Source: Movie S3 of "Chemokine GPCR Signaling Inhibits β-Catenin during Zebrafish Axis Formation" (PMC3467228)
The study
The authors alter the level of Ccr7, a chemokine G-protein coupled receptor, in early zebrafish embryos and examine embryonic axis formation, beta-catenin and intracellular calcium.

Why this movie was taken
It is an example from an embryo injected at the one-cell stage with 10 ng of MO1-ccr7, a morpholino designed to block translation of ccr7 RNA; companion movies show a control embryo and one given ccr7 RNA. Embryos were also injected with Calcium Green-1 dextran (calcium-sensitive) and tetramethylrhodamine dextran (calcium-insensitive reference). The single panel appears to overlay the two, green for Calcium Green and red for rhodamine, but no label confirms this. Confocal imaging focused on the superficial cell layer, starting at about the 256- to 512-cell stage (2.5 to 2.75 h post-fertilization). The movie has 39 frames; the caption gives 4 min (about 6 s per frame), whereas the methods give one image per 8 to 10 s. No clock or scale bar is visible in the frames seen.

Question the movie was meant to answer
Does the calcium signal in the superficial cells of this embryo change over time, and if so where, how often and for how long?

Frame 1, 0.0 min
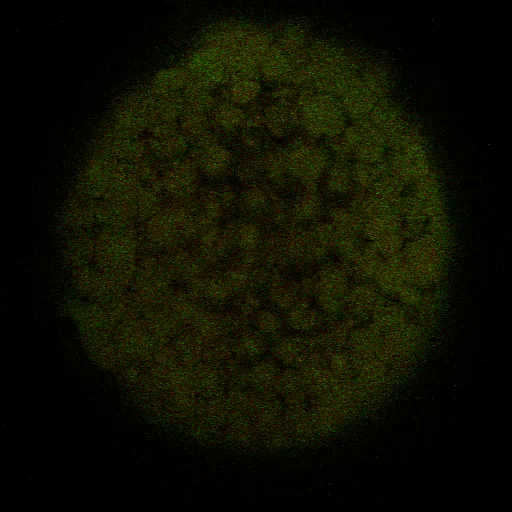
The blastoderm at this stage is a mound of a few hundred blastomeres on the yolk, dividing rapidly and running mostly on maternal RNA and protein. Its superficial cells are becoming the enveloping layer. In other zebrafish work, blastula-stage cells fire brief calcium transients, thought to arise as IP3 opens channels in the endoplasmic reticulum before pumps clear the ion, and calcium has been proposed to dampen beta-catenin, which specifies the dorsal axis (PMC4072529). Active Ccr7 limits beta-catenin-driven dorsalization (PMC5990360), and as a G-protein coupled receptor it could act through phospholipase C. The morpholino should reduce new Ccr7 synthesis, though not protein already stored in the egg, and its effect can exceed that of the mutation (PMC5990360). The movie asks whether transients persist.

Most cells appear to be near resting calcium, with Calcium Green and rhodamine both dim and mixed. The exception is one blastomere at the edge of the section, beside the protruding bulge of tissue. Its ratio of Calcium Green to rhodamine is about 1.5, against 1.2 in the cells around it, so its calcium may be raised. Rounded blastomeres are separated by dark, dye-free gaps, especially centrally, where the optical section probably passes through less of the cytoplasm. Calcium Green is also slightly stronger along one broad sector of the edge, which does not resemble a single-cell event. One frame cannot show whether a cell is rising, falling or steadily different.

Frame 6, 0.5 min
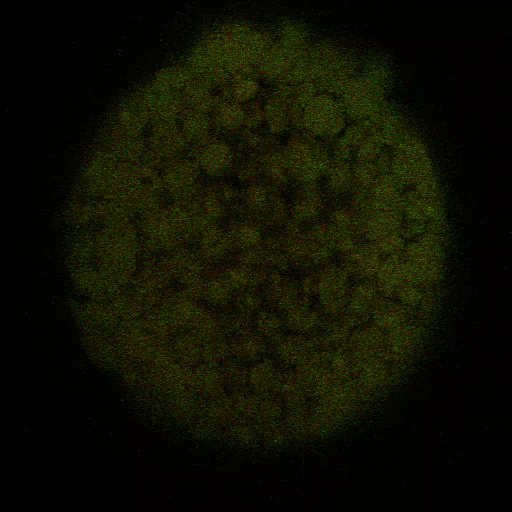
The edge blastomere beside the protruding bulge finishes a small calcium transient. Its Calcium Green signal holds through 0.2 min and drops by nearly a fifth by 0.4 min, while rhodamine stays almost level, so the cell is probably pumping calcium back into the ER or out, and has not simply left focus. An adjoining edge cell is also slightly raised until 0.3 min and falls at 0.4 min. The two may be coupled or may have fired independently.

New rises begin before this interval ends. From about 0.4 min, Calcium Green climbs at two places farther along the same side of the edge without a matching rise in rhodamine, and by 0.5 min their dye ratio reaches about 1.6, from roughly 1.2. A smaller, briefer rise appears near the opposite edge at 0.4 min. Local rises of this kind fit IP3-driven release, so this embryo is not silent.

One large blastomere near that side becomes more sharply bounded, now partly ringed by a dye-free gap. It may be rounding up for division as weak contacts loosen, though a small focus shift would look similar. Both dyes remain mixed in it, so its change gives no evidence of calcium release.

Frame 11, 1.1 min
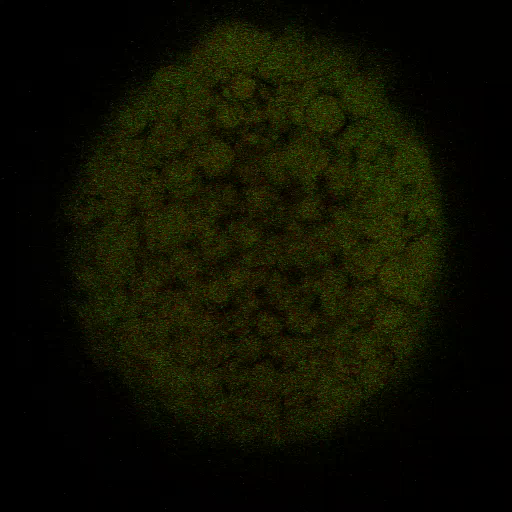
The two edge sites that were rising at 0.5 min now return toward rest. Their dye ratio is still near 1.5 to 1.6 at 0.6 min; one is back to about 1.2 by 0.8 min and the other by about 1.1 min. Rhodamine also declines there as the edge slips out of the optical section, but Calcium Green falls further, so part of the dimming is probably calcium being cleared. Each rise lasts roughly half a minute, a plausible length for a single release from the ER followed by pumping. No other cell shows a convincing rise, and the interior blastomeres stay near resting calcium, varying no more than the frame-to-frame flicker.

The large rounded blastomere keeps its shape and partial dye-free rim, with no cleavage furrow. That neither confirms nor excludes the earlier guess of mitotic rounding, because division can take several minutes. Around it, the gaps between cells shift slightly, as expected for loosely adhering blastomeres, though small focus changes could contribute.

Small, local transients at the edge therefore persist after the morpholino. Whether they are fewer or weaker than normal needs the control.

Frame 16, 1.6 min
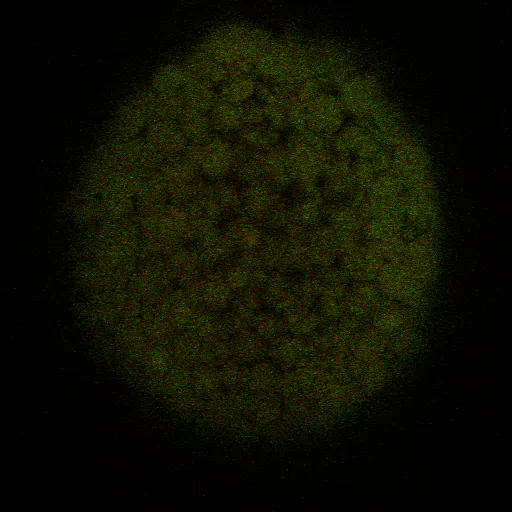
A single patch at the edge opposite the large rounded blastomere shows another brief calcium rise. Its Calcium Green signal increases by about a third at 1.2 to 1.3 min while rhodamine there stays level, taking the dye ratio from about 1.0 to nearly 1.5. It falls at 1.4 min and is almost back by 1.5 min. A jump within one or two frames followed by a slightly slower decline is what release from the ER and clearance by pumps would produce, although the patch is dim and its cell boundary is not resolved. Elsewhere Calcium Green stays slightly ahead of rhodamine across a broad sector beside the large rounded blastomere, but this excess spans many cells and does not rise and fall.

Cell contacts also change. The large rounded blastomere loses much of its sharp outline by 1.6 min, while the gap beside it becomes branched and the neighbour across that gap becomes better defined. The cells are probably shifting weak adhesions, though a focus change could contribute. With no furrow seen, this slightly weakens the earlier guess of mitotic rounding, but cleavage could be hidden below the section.

The embryo keeps producing sparse, isolated rises at its edge, which argues against complete loss of calcium signalling.

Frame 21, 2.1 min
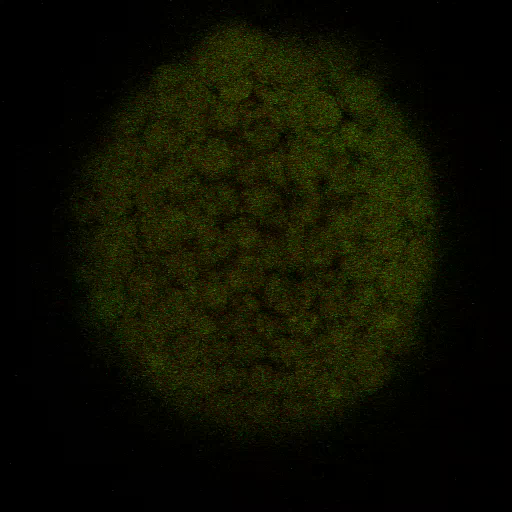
A patch of cytoplasm at the edge opposite the large rounded blastomere begins a new calcium rise. From 2.0 min its Calcium Green signal increases by about a third while rhodamine stays level, and by 2.1 min the dye ratio has climbed from about 1.1 to 1.5. It lies well along the edge from the patch that rose at 1.3 min, so a different cell is probably responsible. A fainter patch between the two had a weaker rise near 1.8 min, but lies so close to the dim edge that it remains a guess. The broad sector where Calcium Green leads rhodamine shows no such pulse.

By contrast, the small neighbour at the inner end of the gap beside the large rounded blastomere brightens in both dyes together, so it is coming into the optical section and not releasing calcium.

The large blastomere is again clearly outlined from about 1.9 min, so the loss of outline at 1.6 min was probably a passing focus or contact change and should not count against mitotic rounding. No furrow is visible.

The rises seen so far appear near the edge in scattered places, without a wave linking them, as expected if cells fire independently.

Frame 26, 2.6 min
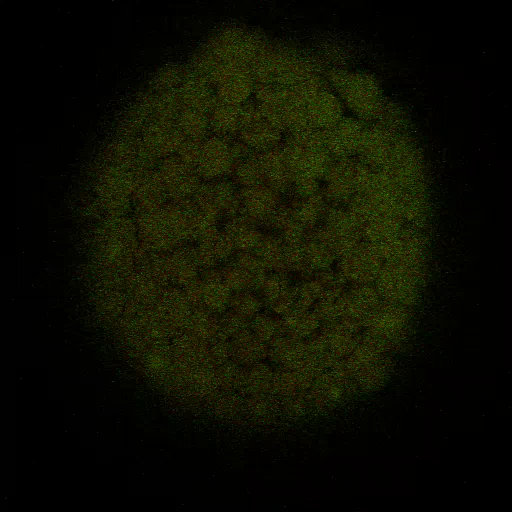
The patch at the opposite edge completes its calcium transient. Its dye ratio stays near 1.5 at 2.2 min, falls to about 1.2 at 2.3 min and is back to rest by 2.4 min, while rhodamine remains level. The rise therefore lasts about a third of a minute. Level rhodamine makes focus an unlikely cause, so clearance by calcium pumps is the better reading. The superficial cells otherwise stay near resting calcium through the rest of the interval, with no second convincing rise. The broad sector where Calcium Green leads rhodamine persists without pulsing, which points to uneven dye loading or optics more than to repeated release, though a sustained calcium difference is not excluded.

Cell contacts change more clearly. From about 2.2 to 2.4 min the gap beside the large rounded blastomere extends into a continuous cleft, and the edge cell across it regains a rounded outline. These neighbours are probably loosening their adhesion, perhaps with mitotic rounding, although a focus shift could also expose the cleft. Neither cell shows a furrow or an accompanying calcium rise, so this reshaping proceeds without a detectable transient.

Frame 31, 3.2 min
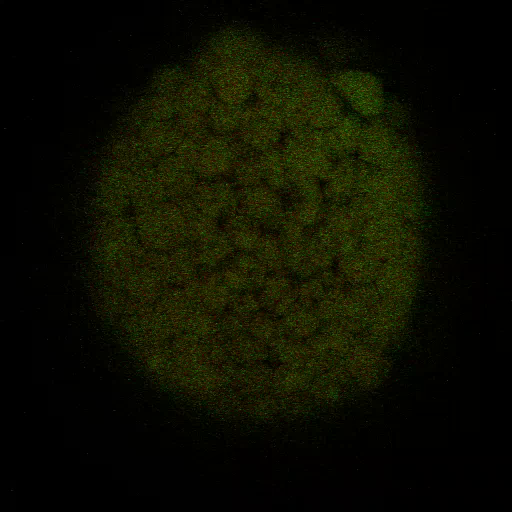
Calcium rises in three cells or patches within half a minute. The small cell at the inner end of the cleft jumps first: its ratio of Calcium Green to rhodamine goes from about 1.3 to 1.5 at 2.7 min and relaxes by 2.9 min, with rhodamine level. The protruding bulge elsewhere along the edge follows at 2.8 min, with a ratio of about 1.5 against 1.1 before, and is still raised at 3.2 min although its tissue is now leaving the section.

The edge blastomere across the cleft gives the clearest event. From about 2.8 min its Calcium Green signal climbs steadily, and by 3.2 min its dye ratio is nearly a fifth above its resting level. Rhodamine in the same cell does not change, so the cell is not simply lifting into the section. A gradual rise over four or five frames, spread through one cell, is what IP3-driven release from the ER could produce. The small cell and this blastomere lie close together and fire in sequence, so a signal could have passed between them, but the distant bulge fires in the same period and chance is just as likely.

The cleft was already open before this rise began. The large rounded blastomere loses its outline without a furrow, so its mitotic rounding remains unproven.

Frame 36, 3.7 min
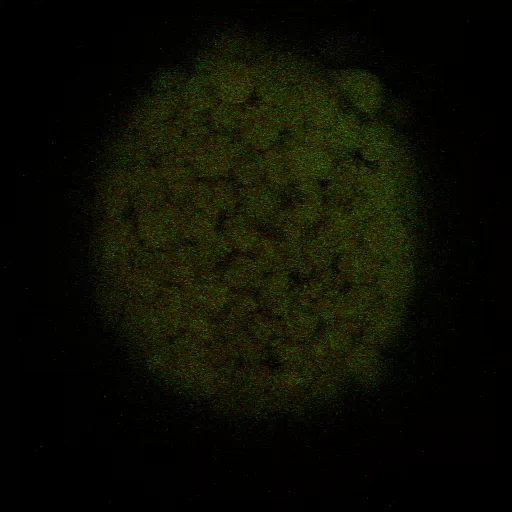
The edge blastomere completes one slow calcium transient. Its ratio of Calcium Green to rhodamine peaks at 3.3 to 3.4 min, about a quarter above rest, has lost nearly two thirds of that rise by 3.5 min and is back to baseline by 3.6 min. Rhodamine in the cell barely changes across the peak and fall, so calcium being pumped into the ER or out of the cell explains the drop better than sinking out of the section. The rise took over half a minute and the fall about a quarter of a minute, so the whole episode lasted about 0.8 min on the label times, with half a minute or so above half its height.

No neighbour fires a comparable transient in turn. One adjoining cell is raised by about a tenth over the same frames and relaxes with it, which could be weakly coupled release or light spilling over from the brighter cell. The release therefore stayed essentially local, unlike a calcium wave.

Nearby, a gap between blastomeres deepens from 3.5 min, probably from further shifts in adhesion. The transient shows that at least one superficial cell can still release and clear calcium in a morpholino embryo, perhaps using stored Ccr7 or another receptor.

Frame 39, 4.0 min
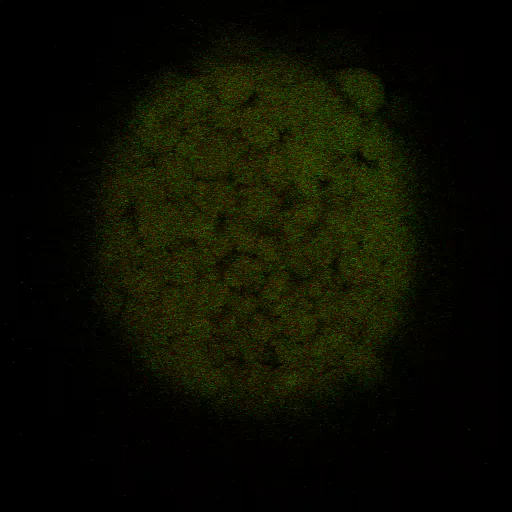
Most superficial cells end the movie near resting calcium. The edge blastomere keeps a clear outline, yet its Calcium Green signal stays close to that of its neighbours, apart from a one-frame rise in its dye ratio at 4.0 min that cannot be judged without later frames. A sharp outline therefore does not by itself make this cell bright, which fits a real calcium rise followed by clearance.

A patch at another part of the edge, near the bulge, may be starting a new rise. Its ratio of Calcium Green to rhodamine climbs to about 1.5 by 4.0 min, but rhodamine falls there as the edge leaves the section, so part of this is probably optical.

Interior blastomeres shift against one another without a furrow or a local calcium rise, through changing adhesion or focus drift.

Over the whole movie, the embryo gives roughly eight small calcium rises, nearly all in cells at or near the edge of the section. Most last about a third to half a minute, and the longest, in the edge blastomere, about 0.8 min on the label times, or 1.1 to 1.3 min at the methods' interval. Such weak, scattered signalling could reflect reduced Ccr7-driven release, but one embryo cannot show the cause without controls.

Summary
Superficial blastomeres in early zebrafish embryos can release ER calcium through IP3-gated channels when receptors activate phospholipase C, and pumps then restore resting levels. The morpholino should limit new Ccr7 but not maternal protein. Here, most cells stayed near resting calcium for 4 min, but about eight brief local rises appeared, in which Calcium Green climbed without rhodamine. They occurred beside the protruding bulge at 0.0 min, at two edge sites near 0.5 min, at the opposite edge at 1.3 and 2.1 min, in a small cell by the cleft at 2.7 min, in the bulge at 2.8 min, and in one edge blastomere from 2.8 min. This last event was the clearest: its dye ratio peaked about a quarter above rest at 3.3 to 3.4 min and recovered by 3.6 min, with rhodamine nearly level, so release and clearance explain it better than focus.

Meanwhile the section lost about a quarter of its area and its dark centre filled in, probably because the focal plane moved toward the animal pole or the blastoderm changed shape. The control's section shrinks too, so this is not a morpholino effect. The "edge" is the edge of this section, perhaps not the true blastoderm margin.

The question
Yes, weakly. Calcium changes over time in scattered single cells or patches, nearly all at or near the edge, roughly twice a minute. Most rises last about a third to half a minute, and the longest about 0.8 min on the label times, or 1.1 to 1.3 min at the methods' interval. The comparison of 2.6, 3.3 and 3.6 min shows the best example. The faintest rises lie close to the noise, so the count is approximate. The control embryo has one much stronger release, an edge blastomere whose dye ratio rises by about a third near 1.8 min, but a similar number of small rises; the embryo given ccr7 RNA has more. With one embryo of each kind, differing in brightness, I cannot say that losing Ccr7 reduced signalling. Mutants lacking Ccr7 also show milder axis effects than morpholino embryos (PMC5990360), so off-target effects are possible.

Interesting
1. Rises cluster at the edge of the section, while interior cells stay flat. The outermost cells may be the ones able to fire, since the interior of this section probably cuts deeper cells, but signal from depth may also be harder to detect. Confidence is high in the pattern and low in its cause. Z-stacks with an enveloping-layer marker would separate these.

2. The edge blastomere is separated by a cleft from about 2.4 min, before its calcium rise begins at 2.8 min, and it stays outlined after dimming. Calcium is therefore unlikely to have opened the cleft, though loosened contact could precede release. Confidence in the order is moderate and in any link low. Calcium buffering with a membrane marker would test it.

3. Calcium Green leads rhodamine over one broad sector throughout, and the ratio also creeps up in the centre as the section narrows. The control's centre does the same, so depth-dependent optics probably explain the creep. The sector could be a sustained regional calcium difference, but uneven loading or optics is more likely. Rotating the embryo, using a genetically encoded ratiometric sensor and later marking the dorsal side would test it.

